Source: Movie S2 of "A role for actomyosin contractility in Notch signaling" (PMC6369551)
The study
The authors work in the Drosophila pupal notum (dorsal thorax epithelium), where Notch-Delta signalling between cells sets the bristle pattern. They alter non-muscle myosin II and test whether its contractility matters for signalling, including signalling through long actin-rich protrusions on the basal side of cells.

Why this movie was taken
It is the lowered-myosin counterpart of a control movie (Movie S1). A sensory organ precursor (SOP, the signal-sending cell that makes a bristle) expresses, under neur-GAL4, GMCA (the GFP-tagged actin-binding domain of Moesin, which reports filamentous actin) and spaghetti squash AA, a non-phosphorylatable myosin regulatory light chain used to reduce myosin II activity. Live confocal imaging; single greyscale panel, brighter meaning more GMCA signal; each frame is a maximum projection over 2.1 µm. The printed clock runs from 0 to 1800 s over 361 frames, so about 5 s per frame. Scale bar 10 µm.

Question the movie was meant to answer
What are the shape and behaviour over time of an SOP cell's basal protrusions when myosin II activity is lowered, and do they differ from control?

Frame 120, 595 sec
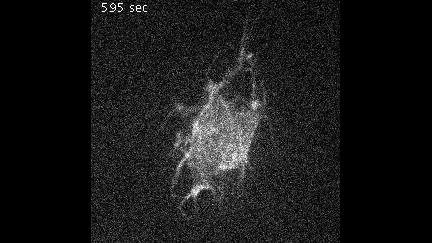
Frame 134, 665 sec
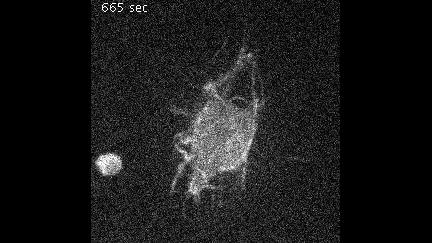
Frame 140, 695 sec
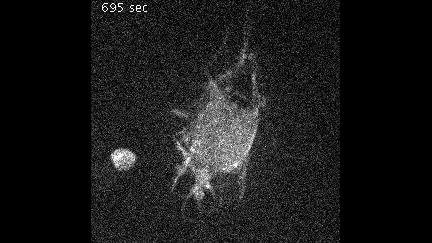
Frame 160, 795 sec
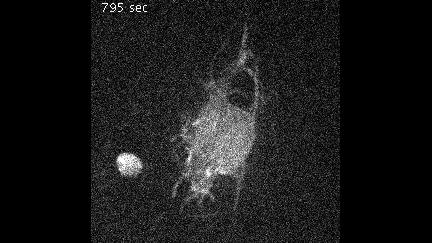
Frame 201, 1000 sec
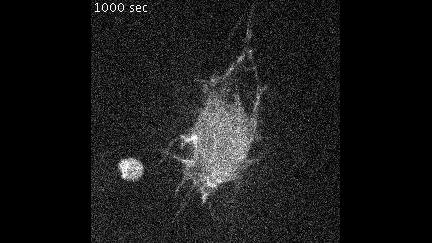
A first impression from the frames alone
The distal junction holds its position for about 12 min while the processes reaching it are swapped and rebuilt. Seen: from about 510 to 1230 s the node stays within roughly 1 µm of one place (my contact-sheet estimate). Over the same period one strand fades, condenses and dims, the other arches and kinks, and the gap to the body opens and refills. A thin process leads to about the same distal region at most sampled times from 0 to 1800 s, although its roots go from braided strands to a two-strand junction, a taper, a loop and then one curve. The notes treat these as successive events and do not point out that the site outlives its supports. Inference: the SOP may keep a long-lived adhesion to an unlabelled neighbour or to matrix and re-root onto it. A signalling contact could then last longer than any single filopodium would suggest. Low myosin might favour this by reducing pulling, but this movie alone cannot show that.

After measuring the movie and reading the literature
Forked cell protrusion keeps its fork in place
In the one low-myosin fly bristle precursor filmed, one fork in its actin protrusions stayed within about one micrometre for around 13 minutes, but no strand was cleanly seen to let go and be replaced at that fork, so a lasting contact site that outlives its strands is not shown.

What cannot be tested comes first. Whether this fork is an adhesion, a zipper or a gap between neighbours needs labelled neighbours, z-stacks, cutting and more cells. Here there is one projected channel and one cell per genotype, so cause and any myosin effect stay open.

Bristle precursors in the fly notum send thin actin protrusions under their neighbours, thought to make brief signalling contacts. The first reader saw that in one low-myosin precursor a fork stayed put for 12 minutes while its supports were replaced.

The staying put is real for this one fork. It was found in 162 of 166 frames between 480 and 1305 s, and over the stated frames lay at most 1.07 um from its median position, while the body centroid moved 1.1 um. Several measurements weaken it. The branch shifts about 1 um near 800-855 s, and stricter linking gives at most 495 s. Randomly shifted blocks matched its 850 s in the most extreme of 40 runs (95th percentile 600 s). A neighbouring fork lasted longer, 955 s, so 2 of 133 tracks in this cell reach 800 s. The node is only slightly steadier in the lab frame than relative to the body.

Replacement of supports is overstated. The right strand is followed throughout. Its link to the node weakens to 2.4 background SD at 1120-1180 s, still above the empty-background maximum of 0.94, then recovers. That is near-loss, not proven detachment. A new body-side strand appears near 1090-1100 s, but by eye joins the old strand away from the node. Clean swaps at the node: none shown. By 1320 s no branch point is found there, though a faint signal persists.

The paper's protrusion lifetime is 10.2 +/- 4.6 min for this genotype and 9.9 +/- 4.2 for control, so a 13-14 min fork fits a single protrusion. The claim that contact outlives filopodia does not follow.

Neither other movie repeats 800 s. The control cell's longest fork lasted about 5 min, with far fewer forks detected. In the explant 6 of 1180 junctions lasted at least 600 s, none 800 s, against none of 600 s in the nulls.

I favour protrusions that zip together or share a gap between neighbours (inferred). Nearest known is axon zippering, where vertices settle at equilibrium; what is new is one example in these protrusions. The paper tracks no such fork in Figs 4, 6, 7, S4 or the text read.

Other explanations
1. Discrete long-lived adhesion to a neighbour or matrix, re-used by new strands (about 15%). For: lab-frame stability; near-loss and recovery of one strand, by eye through a stub at the node; a thin basement membrane exists by 14 h APF. Against: 0 clean detachments (minimum 2.4 against background maximum 0.94); the new body-side strand joins away from the node; ~1 um branch shift; the fork lies in mid-protrusion, not at a tip; the branch is lost within ~200 s of the near-loss.

2. Overlap of strands in a 2.1 um projection (about 13%). For: one projected channel; branch and bead are offset at 555-790 s. Against: strands kink and arch while the node moves little.

3. Successive unrelated nodes in a busy region (about 12%). For: randomly shifting 100 s blocks gave longest tracks of median 395 s, 95th percentile 600 s and maximum 850 s in 40 runs, so the observed 850 s was matched by chance; tight radii break the track; another track sits at (245,54) from 0-435 s. Against: rotation null maximum 375 s; continuous look in close-ups.

Excluded: repeated frames. Unlikely: transport with the body, a fixed optical spot, since the node fades. Lower myosin as cause is untestable with one cell per genotype.

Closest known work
Nearest: PMC5478281 (opened), axon-shaft zippering in culture, where a vertex moves until tension and adhesion balance. Same: a fork of adhering processes that holds position. Differs: axons, with tension manipulated and measured. What is left as new: one example of a persistent fork in an SOP's basal protrusions, with cause untested.

PMC6369551 (source, opened): basal network, contacts along protrusions, protrusion lifetimes; no fork tracking.
PMC3104346 (opened): transient notum contacts, filopodia ~500 s.
PMC7550624 (opened): review; microchaete filopodia under 10 min, zebrafish Delta protrusions 6.8 h.
PMC8131103 (opened): Ihog trans-binding stabilises and bundles cytonemes.
PMC4958321, PMC10511103, PMC8933001, opened: notum protrusions in patterning; no fork lifetime in the passages read.
PMC10958205 (opened): notum basement membrane at 14 h APF.
Cohen 2010 Dev Cell did not come up and was not read.

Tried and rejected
Body transport: unlikely, drift differs, though the SD difference between frames is small. Duplicate frames: none. Early detachment of the right strand at 580-640 s, suspected by eye: bottleneck stays near 13. My own earlier wording that a strand was lost and returned, and that the same strands hold the fork, is withdrawn: only near-loss is measured, and left-strand identity was not tracked. Myosin comparison with S1: not usable. The control's 1745 s track is a letterbox corner, and tracks near (119,160) in the main movie lie at the round body, not a fork. First S3 analysis used too large a physical radius; replaced by a scaled radius with nulls. The first tracker script failed, rerun in a check. A jitter null at the tighter radii was not run.

